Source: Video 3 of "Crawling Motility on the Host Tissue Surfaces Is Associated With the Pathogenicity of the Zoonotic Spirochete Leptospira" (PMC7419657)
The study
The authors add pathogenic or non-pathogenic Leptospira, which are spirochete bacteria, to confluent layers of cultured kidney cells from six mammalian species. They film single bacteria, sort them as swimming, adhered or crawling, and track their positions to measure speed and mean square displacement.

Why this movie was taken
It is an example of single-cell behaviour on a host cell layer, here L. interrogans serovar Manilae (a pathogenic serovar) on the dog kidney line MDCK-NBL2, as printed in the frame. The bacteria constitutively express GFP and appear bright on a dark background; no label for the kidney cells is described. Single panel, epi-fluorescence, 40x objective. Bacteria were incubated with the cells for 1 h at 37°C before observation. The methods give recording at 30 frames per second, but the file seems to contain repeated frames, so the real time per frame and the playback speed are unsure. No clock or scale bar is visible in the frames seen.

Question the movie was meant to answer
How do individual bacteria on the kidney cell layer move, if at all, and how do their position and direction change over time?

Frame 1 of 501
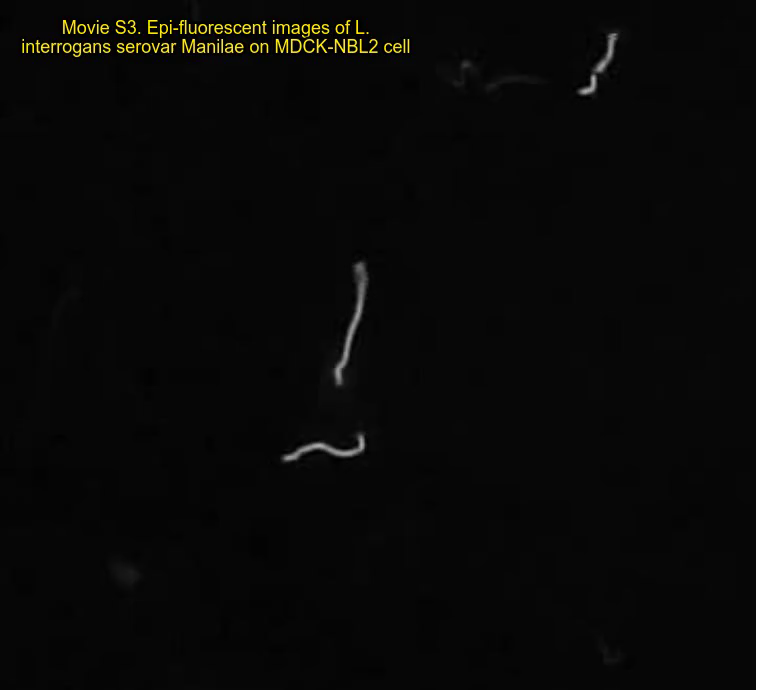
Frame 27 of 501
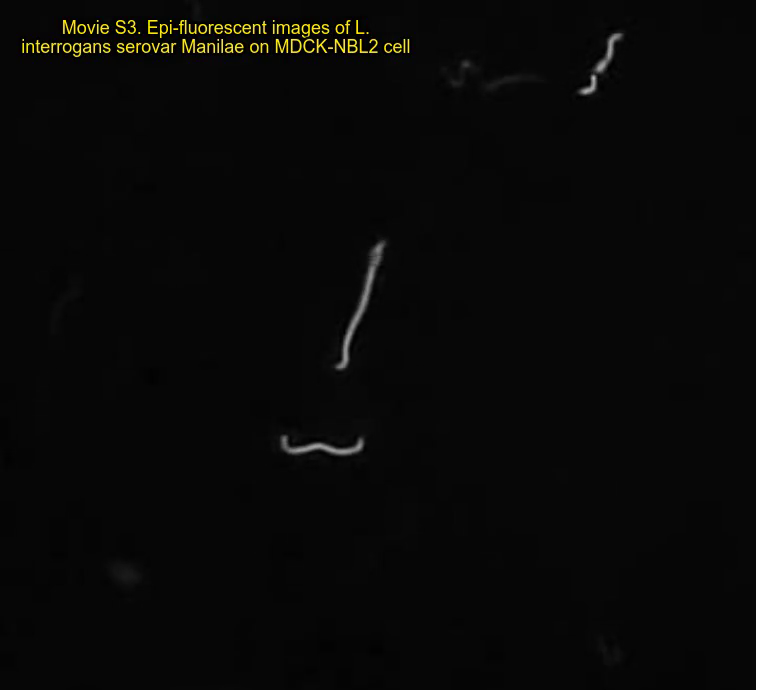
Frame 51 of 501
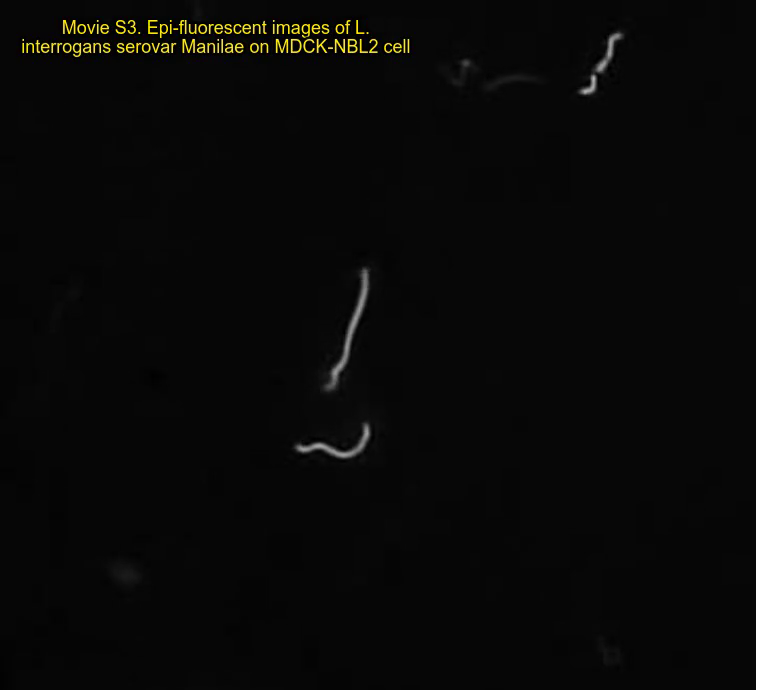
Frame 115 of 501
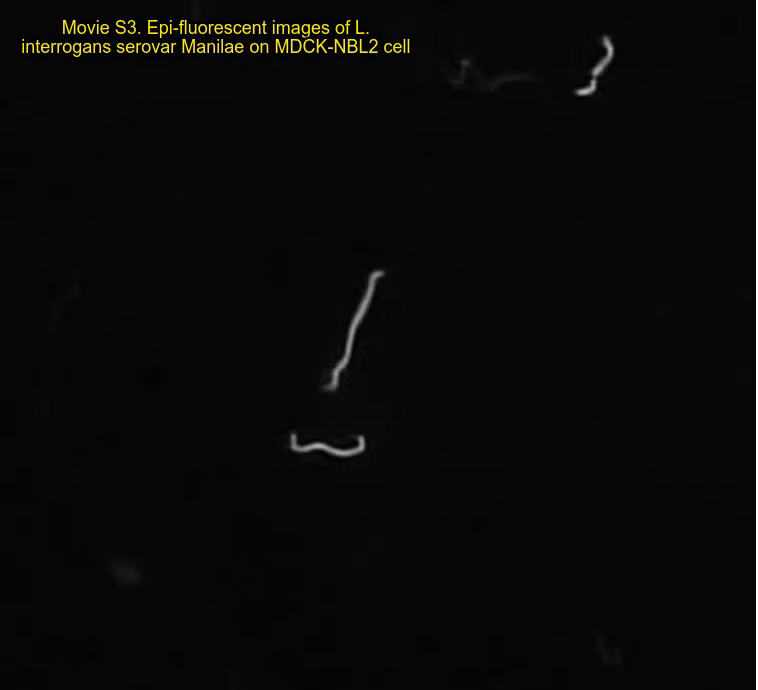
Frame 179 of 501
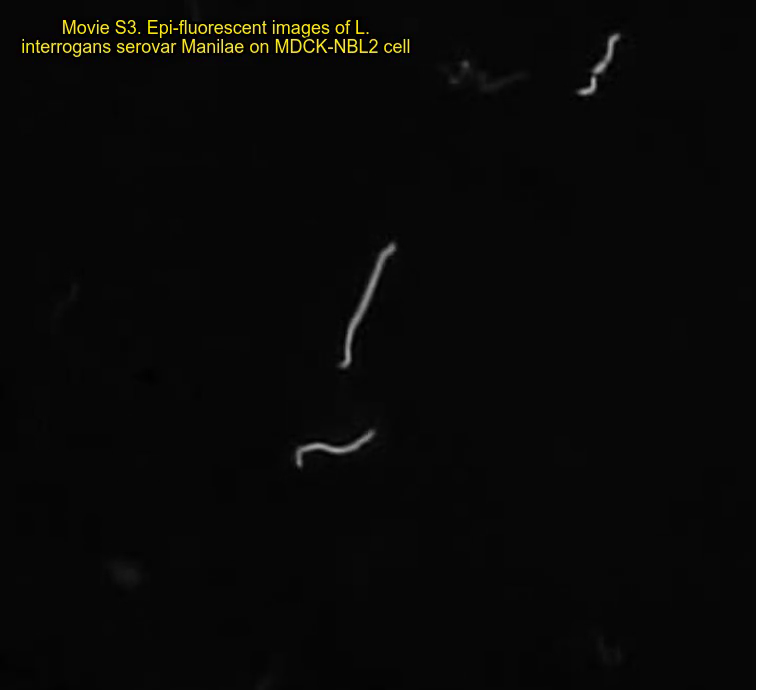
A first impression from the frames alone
Body threads through a surface-fixed curve whose crest never flips, although the ends flip repeatedly. Seen: the mid-body crest stays at nearly the same place, on the same side of the body axis, in all sampled frames. Meanwhile the arms exchange length and at least one end hook flips from one side to the other (e.g. 179/186, 229/241, 386/391). Inference: if the body rolled as a rigid bent rod, its crest should flip too. The body therefore probably turns about its own curved centreline, like a flexible cable in a bent sleeve. A single pivoting contact would hardly hold such a curve, so the hold is probably spread along it (several adhesive sites, a groove, or a host-cell border). The usual roll-and-adhere picture of crawling does not say that a curved track is held in place.

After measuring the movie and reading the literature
Crawling Leptospira slides through bends fixed on the surface
Corkscrew-shaped bacteria crawling on kidney cells slide lengthwise along a curved path that stays put on the surface, like a cable in a bent sleeve, while their free ends swing from side to side.

What could not be tested comes first: nothing here shows directly that the middle of the body turns, or what holds it. That needs a mark on one side of the bacterium or a label on the host membrane.

What is seen is geometry. In the central bacterium the mid-body crest stays within 4 px in x and about 1 px in y for all 501 frames and keeps its side in 495 of 495 scorable ones. Meanwhile the arms exchange length almost perfectly (15-84 against 6.5-80 px, r = -0.965), so most of the ~90 px body passes through. The left hook swaps side at least a dozen times. The held curve is at first longer than the first reader said, including a trough and a turn.

A neighbour carries a natural marker, a gap in its GFP. The gap keeps its distance from the tip, and passes through a corner that stays within about 0.7 px (SD) for 228 frames. That bend belongs to the path, not to the cell.

To see whether this is general, I compared each body with its own earlier outline. A body that slides along its outline should match it unshifted; a rigid body should match after shifting. Path-following won in 6 of 6 bacteria in three movies, clearly in 5 (medians 0.43-0.62 px against 1.57-3.54 px for shift plus rotation). The near-straight vertical cell is almost a tie, and fits a single pivot. Lab-fixed bends beat shuffled frames in 11 of 13 windows of S1 and S2. But only one cell keeps one crest for a whole movie; elsewhere bends last a while and are replaced. All six are pathogenic L. interrogans, so no wider claim is made.

Rigid rolling and a permanent kink are therefore out for the curved cells. Turning inside the curve is inferred: published work has crawling driven by slip-less rotation of the cell cylinder, and the GFP gap fades in motion more than small blur predicts, though pause and motion values overlap. Sliding without turning, or guidance by host relief, remains open.

The source paper calls S3 frequent reversal and follows points. Its Fig 3B displays the held curved segments without comment; Figs 1, 2, 4 and S2 do not add to this. The nearest opened paper, the 2022 review, already has trails and slip-less rotation. What is left as new is modest: marker-based and outline-based evidence that bends belong to the path. Tahara 2018, not available, may already show it.

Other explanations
1. Permanent kink in the body: excluded for S3 upper-right (gap constant, bend coordinate moves ~48 px) and S3 central (arms exchange). <2%.
2. Rigid bent rod that shifts or turns in plane: worse than path-following in 6 of 6 cells at lag 10; at lag 20 the vertical cell is a near tie (1.38 vs 1.45 px, path better in 58% of pairs). Rigid out-of-plane rolling predicts crest inversion: 0 of 495 frames. ~2% for the curved cells.
3. Sliding with no axial turning of the middle, ends gyrating only: NOT excluded. ~20%.
4. Host relief or cell border holds the path: NOT excluded; host cells are invisible in S3. In S1/S2 paths branch and bends occur in several places, which argues against one permanent groove. ~35% as a contributor; compatible with threading.
5. Video compression or repeats: no repeats in S3, marker moves through a still bend, repeats in separate files; S2 has one near-repeat. <2%.
6. One pivot: fits the vertical cell well (a single narrow point with fanning ends), so distributed hold is not general; poor fit to the central crest plus trough. ~10% for the central cell.

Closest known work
NEAREST OPENED: PMC8837006 (Nakamura 2022 review; sections read). Same: says a trail of crawling on a smooth surface was reported by Cox and Twigg, and that crawling is slip-less, driven by cylinder rotation and mediated by mobile outer-membrane components. Left as new: bends fixed to the surface and not the body, shown with a body marker and a path-versus-rigid test.
PMC7419657 (source, opened): displays it in Fig 3B, does not describe it.
PMC10697978 (opened by keyword): crawling efficiency (v/lambda)/f of about 1, i.e. no slip; many-adhesin simulation; centroid tracking, no body shape in passages returned.
PMC13547282 (opened by keyword): notes 'more pronounced deformations' in crawling on tissue, citing the source; measures stiffness.
PMC7434897 (opened by keyword): back-and-forth motion at a gel border.
PMC12956854 (abstract only): gliding cyanobacteria backtracking with preserved curvature.
NOT OPENED: Tahara 2018 (PMC5976277, unavailable), Cox and Twigg 1974, Charon 1981; any may show the same.

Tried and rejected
Central-cell intensity kymograph: no body marker found. Raw hook-flip count of 62 rejected as noisy. Automatic bend finder found the central crest in only 187 of 500 frames, because shallow bends and tip zones are excluded; direct measurement preferred. Bend-finder null failed in 2 of 13 windows: S1 upper 225-372, where the body barely slides, and S2 180-260, where it is nearly straight. Vertical cell: near tie with rigid shift plus rotation at lag 20. Path fidelity falls with lag (within 2 px: 84-100% of pairs at lag 10, 71-97% at lag 20), so paths are not permanent. GFP-gap contrast as a rotation readout: suggestive, overlapping distributions, focus uncontrolled. S1 upper tracing noisy before frame 225. No speeds claimed, as real time per frame is unknown.

